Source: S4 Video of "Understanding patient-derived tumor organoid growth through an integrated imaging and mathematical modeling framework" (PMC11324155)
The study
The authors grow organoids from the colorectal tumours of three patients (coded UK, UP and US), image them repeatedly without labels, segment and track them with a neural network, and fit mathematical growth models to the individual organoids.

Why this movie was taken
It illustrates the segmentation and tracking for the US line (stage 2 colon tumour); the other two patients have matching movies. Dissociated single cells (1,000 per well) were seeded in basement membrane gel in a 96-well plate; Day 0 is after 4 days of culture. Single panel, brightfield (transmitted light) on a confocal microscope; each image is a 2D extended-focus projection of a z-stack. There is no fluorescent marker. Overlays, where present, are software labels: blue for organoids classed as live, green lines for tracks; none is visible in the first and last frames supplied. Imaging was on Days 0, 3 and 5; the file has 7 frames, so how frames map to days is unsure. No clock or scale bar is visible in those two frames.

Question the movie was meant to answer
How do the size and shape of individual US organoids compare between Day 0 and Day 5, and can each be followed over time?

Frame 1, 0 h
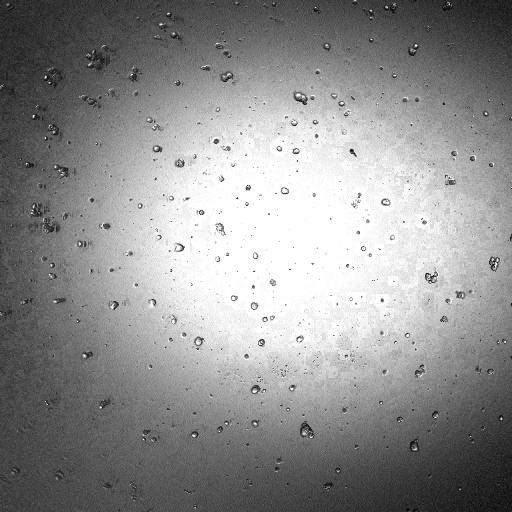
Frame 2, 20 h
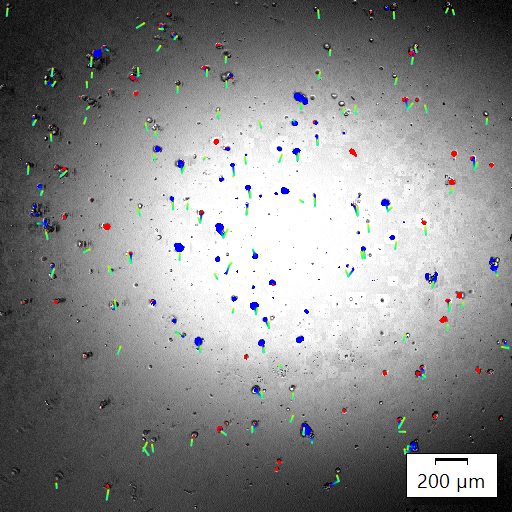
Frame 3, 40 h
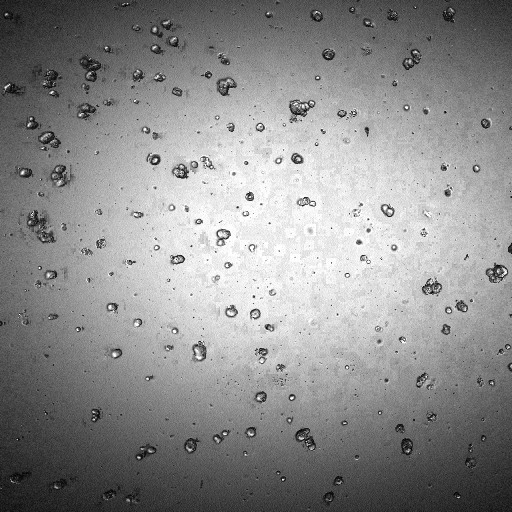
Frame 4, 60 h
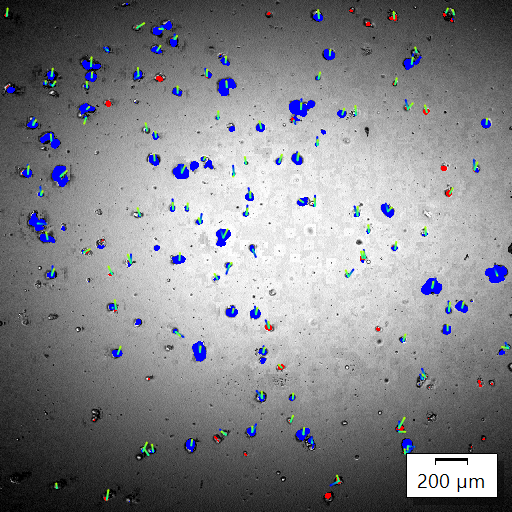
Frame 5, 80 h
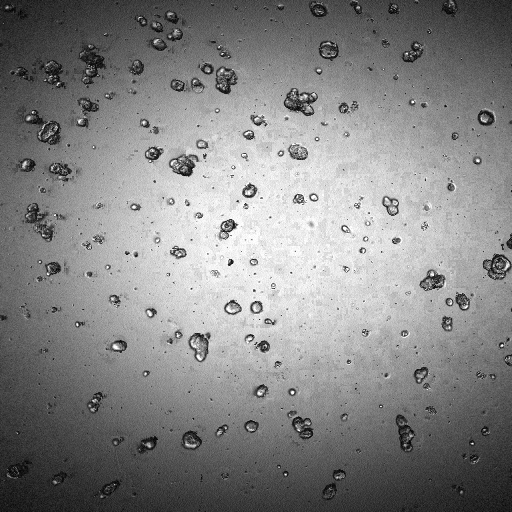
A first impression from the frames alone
One isolated founder goes from one to two to three lobes with no neighbour joining. Frames: a roughly 50 µm body is nearly round on Day 0, two pressed units on presumed Day 3 and three lobes on presumed Day 5, with no neighbour close enough to have joined it. Inference: lobes can arise within one body, through several growth centres or weak compaction, so lobing is not a reliable sign of aggregation. The added lobe between sessions hints at stepwise lobe formation, which a smooth sphere growth model would miss. The Day 0 body could already have held two cell groups, so clonality is not proven.

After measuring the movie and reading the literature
An isolated tumour organoid gains lobes
One lone colon-tumour organoid enlarges from a compact oval to two and then three lobes with no sizeable neighbour seen to join it, but it may already have been partly divided at the start, and lobed growth is ordinary for these lines.

The tests that would decide this claim, clonal colour and hourly 3D imaging, cannot be run on these movies. What follows is one body in one well, with two other wells as comparison.

The body near (386,202) in the US movie best fits the description. The movie holds three sessions, with the last frame a copy of frame 5; Fig 3A labels what appears to be the same well Day 0, 3 and 5. The body grows from 55 to 83 to 111 µm. By eye it is an oval, then two compartments, then three lobes. Outline measures fail to register the lobes, so the count is visual.

No sizeable organoid is seen to join. The nearest object is 158-179 µm away on each day, and five of six neighbours are in place on Day 3, four of six on Day 5. Three things weaken this. The Day-0 body has a partial inner septum (0.23, against 0.00-0.07 in six US peers and 0.55-0.65 for its later self shrunk to the same size). A small nub touches it on Day 3 on the side where the third lobe later lies. An object not obvious on Day 3 appears about 280 µm away on Day 5. So 'one to two' is doubtful, 'two to three' is likely, and origin from within is an inference at about 0.6.

The comparison wells help, within limits. With the same selection, 8 of 8 UK bodies became concave by Day 5, 5 of 8 without a clear Day-0 septum; 0 of 7 UP bodies did, also at overlapping sizes. But 0 of 7 US bodies passed, this one included; three UK bodies already had septa; one UP body with a septum of 0.20 stayed smooth; UK neighbours were not tracked; and each patient is one well. This favours a difference between these wells that follows the line. It does not show clonality or mechanism.

Stepwise lobe formation is not supported: the area rate is 0.277 then 0.291 per day, and three points cannot show steps.

The source paper already calls the lines cryptic, reports UP as most spherical and UK as more cryptic, treats a large cryptic organoid as one body that software may split, and allows early aggregation. It converts area to volume as an ellipsoid. Branching of single bodies is documented in mouse intestinal organoids. What is left is an illustration of ordinary growth.

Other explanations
(1) The Day-0 body already held two or more cell groups, from a seeded clump or a merger before Day 0. About 0.45; compatible with growth from within after Day 0. For: septum 0.23; running the measured rate back 4 days from 55 µm gives a founder of about 31 µm, larger than one cell (my arithmetic from a check, assumes constant rate and volume as area to the 3/2). Against: faster early growth would remove that; one UP body with septum 0.20 stayed smooth (207,107), so a septum of this size does not by itself foretell lobes.
(2) A small cell or cluster attached and became the third lobe. About 0.2. For: the Day-3 nub at that side, 2-3 day gaps, one speck lost from view. Against: no lobe-sized body nearby.
(3) A lobe lay above or below and rotated into view. About 0.2; the projection cannot exclude it.
(4) Resolution or exposure makes the start look round. Partly true: shrinking the later outlines gives solidity 0.962 and 0.951 against 0.97, so outline cannot tell; a full septum would have shown.
(5) Stepwise lobe formation missed by smooth growth models. Not supported: area rate 0.277 then 0.291 per day; three points cannot show steps.

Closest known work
Nearest is PMC11324155 (source, opened): same wells and the same line difference in Day-5 shape, and it already treats a lobed organoid as one body; it lacks a lobe history and an isolation check. PMC4922642 (opened, passages): mouse intestinal organoids gain branches by budding from a sphere or by fission, counted every 6 h in brightfield; same idea in normal mouse tissue, mechanism tied to Paneth and stem cells. PMC5226489 (opened, passages): Caco-2 glands with PTEN loss form multiple lumens; a candidate mechanism only. PMC6710272 (opened, passages): clonal breast cancer spheroids are round or aberrant; colorectal spheroids differ in proliferative capacity; no day-by-day lobing. PMC8346364 (opened, passages): live clonal outgrowth of colorectal tumour organoids, about karyotypes. PMC5871765 (opened, little relevant found). PMC9170716 (abstract only). Left as new: one lobe-by-lobe example, nothing of general weight.

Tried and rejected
Seven other US candidates were viewed and did not fit the description as well: most started elongated or had a touching body. Outline solidity and distance-transform lobe count were dropped because they miss three lobes visible by eye. The first septum measure was dropped because it pinned at 1 for several bodies, a wrong rim reference; the central-axis version separates later days from Day 0. Frame 7 was dropped as a duplicate. The first version of this report understated the neighbours matched at Day 3 (five of six, not four) and left out the Day-3 nub, the UP body with a septum, and the new object near (345,228).

